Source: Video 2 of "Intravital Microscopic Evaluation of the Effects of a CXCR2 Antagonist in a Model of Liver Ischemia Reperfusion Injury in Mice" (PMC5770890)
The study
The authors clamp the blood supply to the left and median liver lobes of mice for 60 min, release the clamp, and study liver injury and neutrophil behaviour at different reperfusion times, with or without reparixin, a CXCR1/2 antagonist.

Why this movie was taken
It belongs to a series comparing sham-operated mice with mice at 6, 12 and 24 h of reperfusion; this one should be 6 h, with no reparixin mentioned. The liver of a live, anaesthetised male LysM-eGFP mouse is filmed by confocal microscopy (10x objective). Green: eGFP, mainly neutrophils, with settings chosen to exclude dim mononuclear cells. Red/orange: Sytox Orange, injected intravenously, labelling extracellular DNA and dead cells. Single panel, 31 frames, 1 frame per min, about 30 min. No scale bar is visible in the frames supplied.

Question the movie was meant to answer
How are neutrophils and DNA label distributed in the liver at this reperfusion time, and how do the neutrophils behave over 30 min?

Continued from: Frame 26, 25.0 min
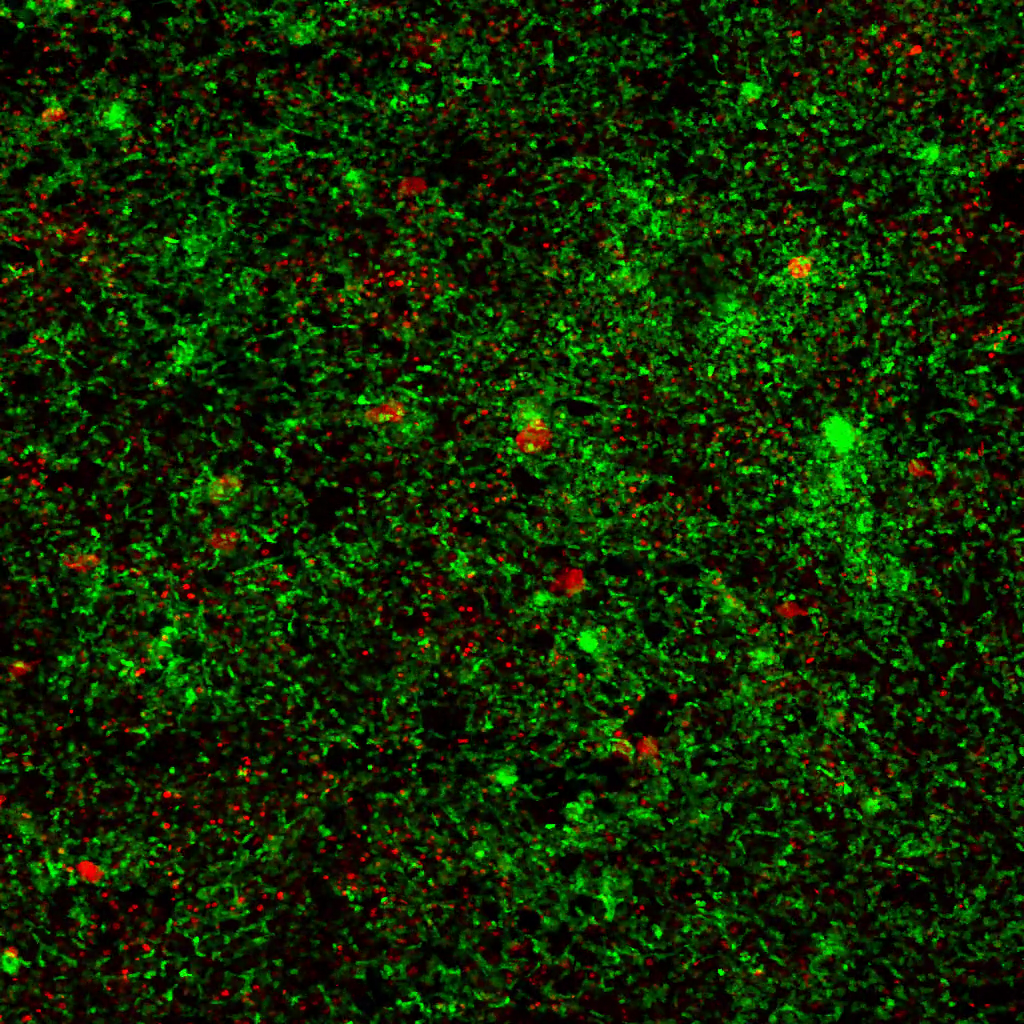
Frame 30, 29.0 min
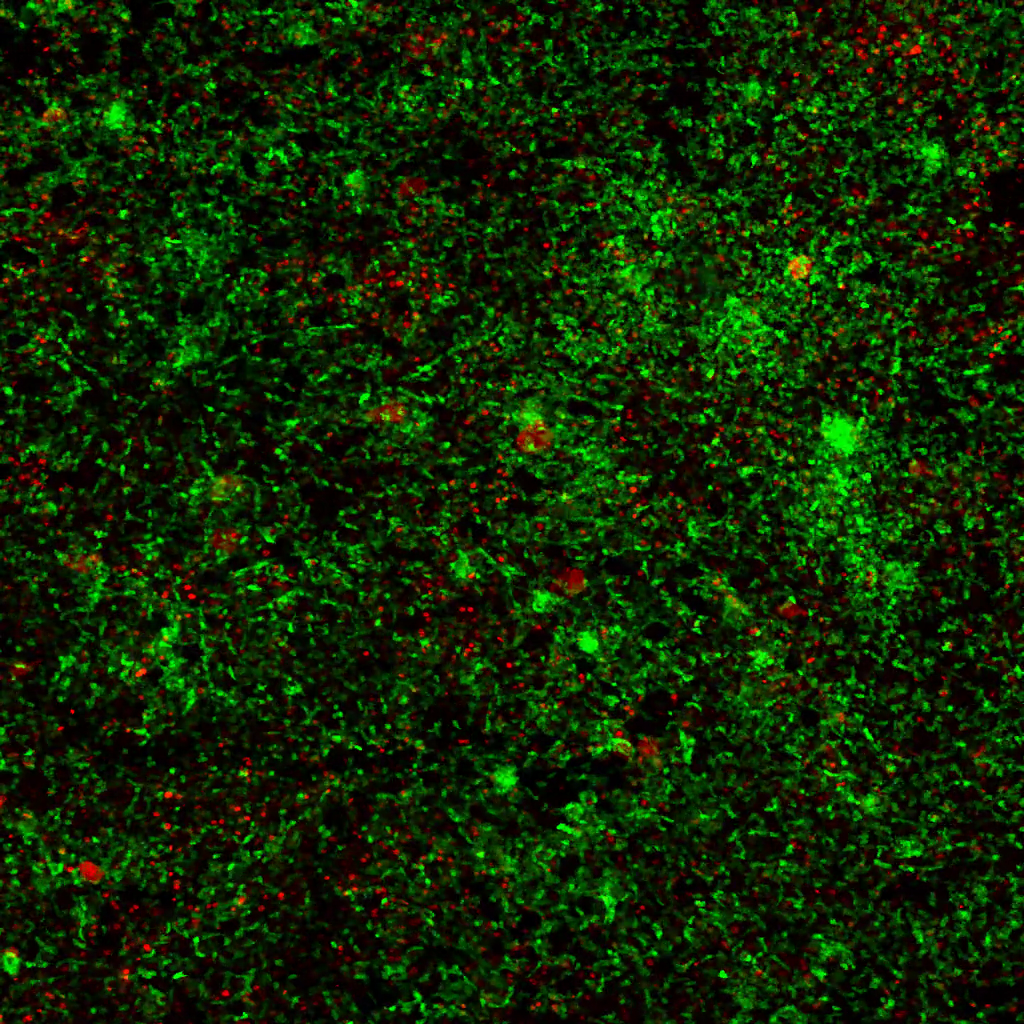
The main neutrophil cluster still holds together, but its edge may be loosening. The core stays at its site from 25 to 29 min, yet its smooth outline becomes ragged and cells at its rim are easier to tell apart, most clearly at 28 to 29 min. Weaker adhesion between rim cells, or cells moving between core and halo, could do this. However, many large Sytox bodies dim over the same minutes, as they did reversibly around 10 min, so a focus shift may explain part of it. This is not yet dispersal: the tail remains broad and crowded.

In the second patch, the haze gives way to a loose crowd of distinguishable neutrophils by 27 to 29 min. Cells may have moved into the imaged plane, or the plane shifted onto them. They have not packed into a core, so a second swarm remains unproven. Neither site gains clear Sytox, so neutrophils can stay densely gathered here for many minutes without evident mass rupture.

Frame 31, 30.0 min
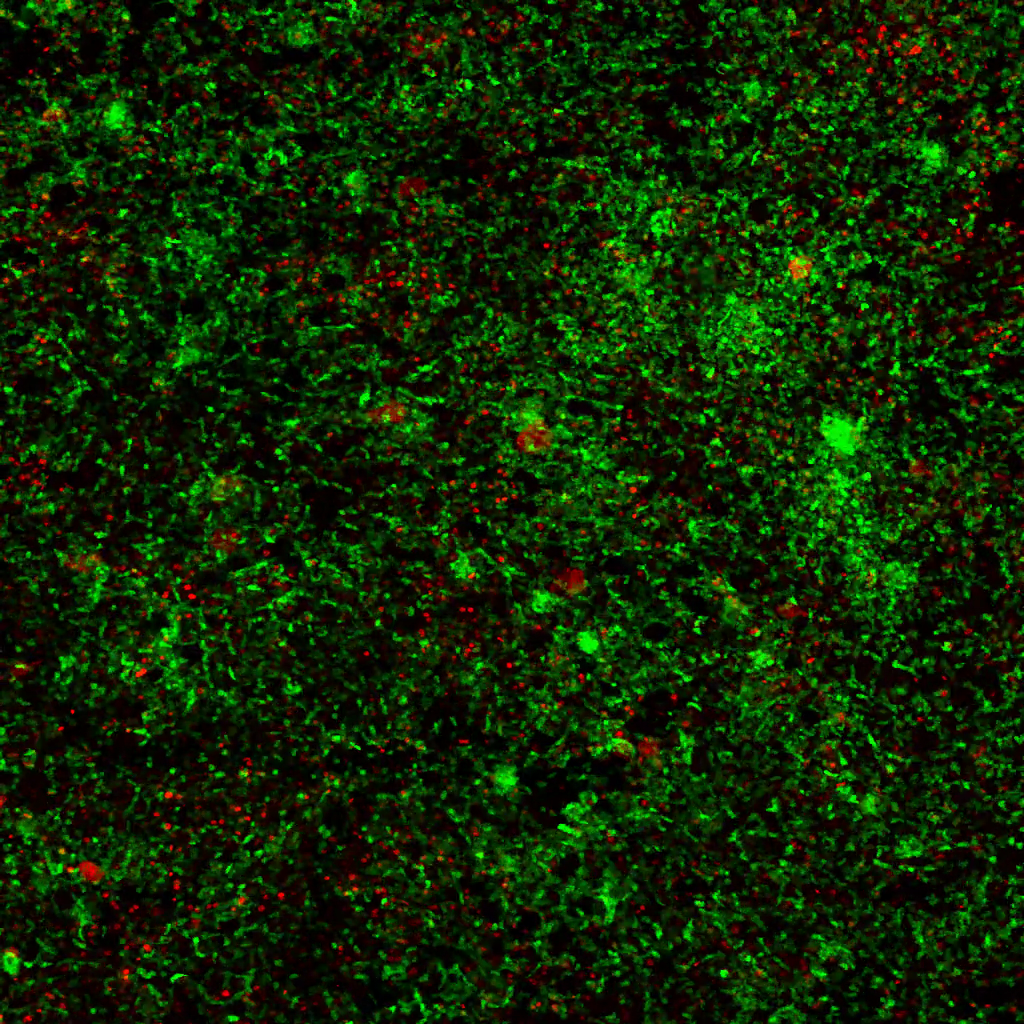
The main neutrophil cluster ends the movie intact, with a bright centre and a still ragged rim. Over this last minute neither its size nor its edge changes much, so the cluster has not dispersed; the looser rim neither recovers nor spreads. A few small Sytox spots at the rim, in the same places since at least 17 min, are a little clearer, but the centre stays free of clear Sytox. The tail remains crowded and loose. In the second patch, neutrophils still form a broad, grainy crowd without a core, so a second swarm stays unproven.

Over 30 min, neutrophils reshuffled throughout the tissue, more slowly toward the end, while one group became a lasting cluster. Adhesion among swarming cells fits this best, though the trigger, the attractants and any trapping by poor flow remain unseen. The cluster formed near Sytox-labelled debris but not on it. The Sytox patches did not spread, and the central one faded steadily, losing more than half its distinct spots while a patch farther out changed little. Removal of dead material or a local change in depth could do this. Most labelled death thus probably preceded filming, and these frames cannot show whether the neutrophils were worsening injury or clearing it.

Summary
After ischemia, dying liver cells release danger signals, and resident macrophages and endothelium help recruit neutrophils through chemokines. Neutrophils enter sinusoids, crawl, and may recruit others. Here the liver is already heavily infiltrated at 0 min, with Sytox-labelled dead cells or DNA in patches and larger bodies. The fine pattern of eGFP-bright cells turns over across several minutes while Sytox landmarks stay in place, which fits slow crawling and shape change among many cells that stay put. From 4 to 7 min, neutrophils crowd together beside the central Sytox patch. They tighten into a knot by 10 min, as the tissue just around it thins, and a dense core by 13 min. From 17 to 30 min the core persists, with a ragged rim at the end, while its tail condenses, loosens and spreads. A second, looser gathering builds from about 20 min and remains coreless at 30 min. Neither site's centre gains clear Sytox, and no patch spreads; the central one fades. Swarming fits the main cluster best, but its trigger and attractants are unseen.

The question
The movie answers this partly. At presumed 6 h, neutrophils occupy nearly the whole field, in and around the Sytox patches rather than only inside them (0 min). Some large Sytox bodies overlap eGFP, but this does not prove neutrophil extracellular traps, and the changes in eGFP on the outer body follow focus (10 to 22 min). Most of the infiltrate reshuffles slowly without net gathering, while one group forms a lasting cluster near dead material but not on it (7, 17, 25 and 30 min). Crowding and one-minute sampling prevent reliable tracking of most cells, so true speeds and direction remain unknown. Beside the series' other films, the sham liver holds only scattered neutrophils. The presumed 12 h and 24 h films already show large neutrophil clusters, several mixed with Sytox, within a sparser infiltrate. With one film per time point, and possibly different settings, these contrasts are only suggestive.

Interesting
First, the infiltrate becomes patchier. Besides the main cluster, small compact eGFP foci absent or indistinct at 0 min are visible by 7 or 17 min, and some persist to 30 min. They could be small swarms or local flow traps. I am fairly sure of the foci, unsure of the cause. Labelling plasma and blocking LTB4 receptors or CXCR2 would help separate these.

Second, the infiltrate slows: the eGFP pattern changes less per minute at the end than at the start, in every part of the field, while the stability of the Sytox pattern does not change. Cells may be adhering or losing responsiveness, but anaesthesia, light exposure or falling flow could also slow them. I am fairly confident of the slowing. Faster sampling of sparsely labelled neutrophils would test it.

Third, the central Sytox patch loses more than half its distinct spots, and large Sytox bodies end about 40% dimmer. The large bodies dimmed reversibly around 10 min, so focus probably explains much of their change. The central patch fades steadily and another patch hardly does, so local clearance is possible, as is a local change in depth; my confidence in clearance is low. Z-stacks, with and without DNase inhibition, could test it.

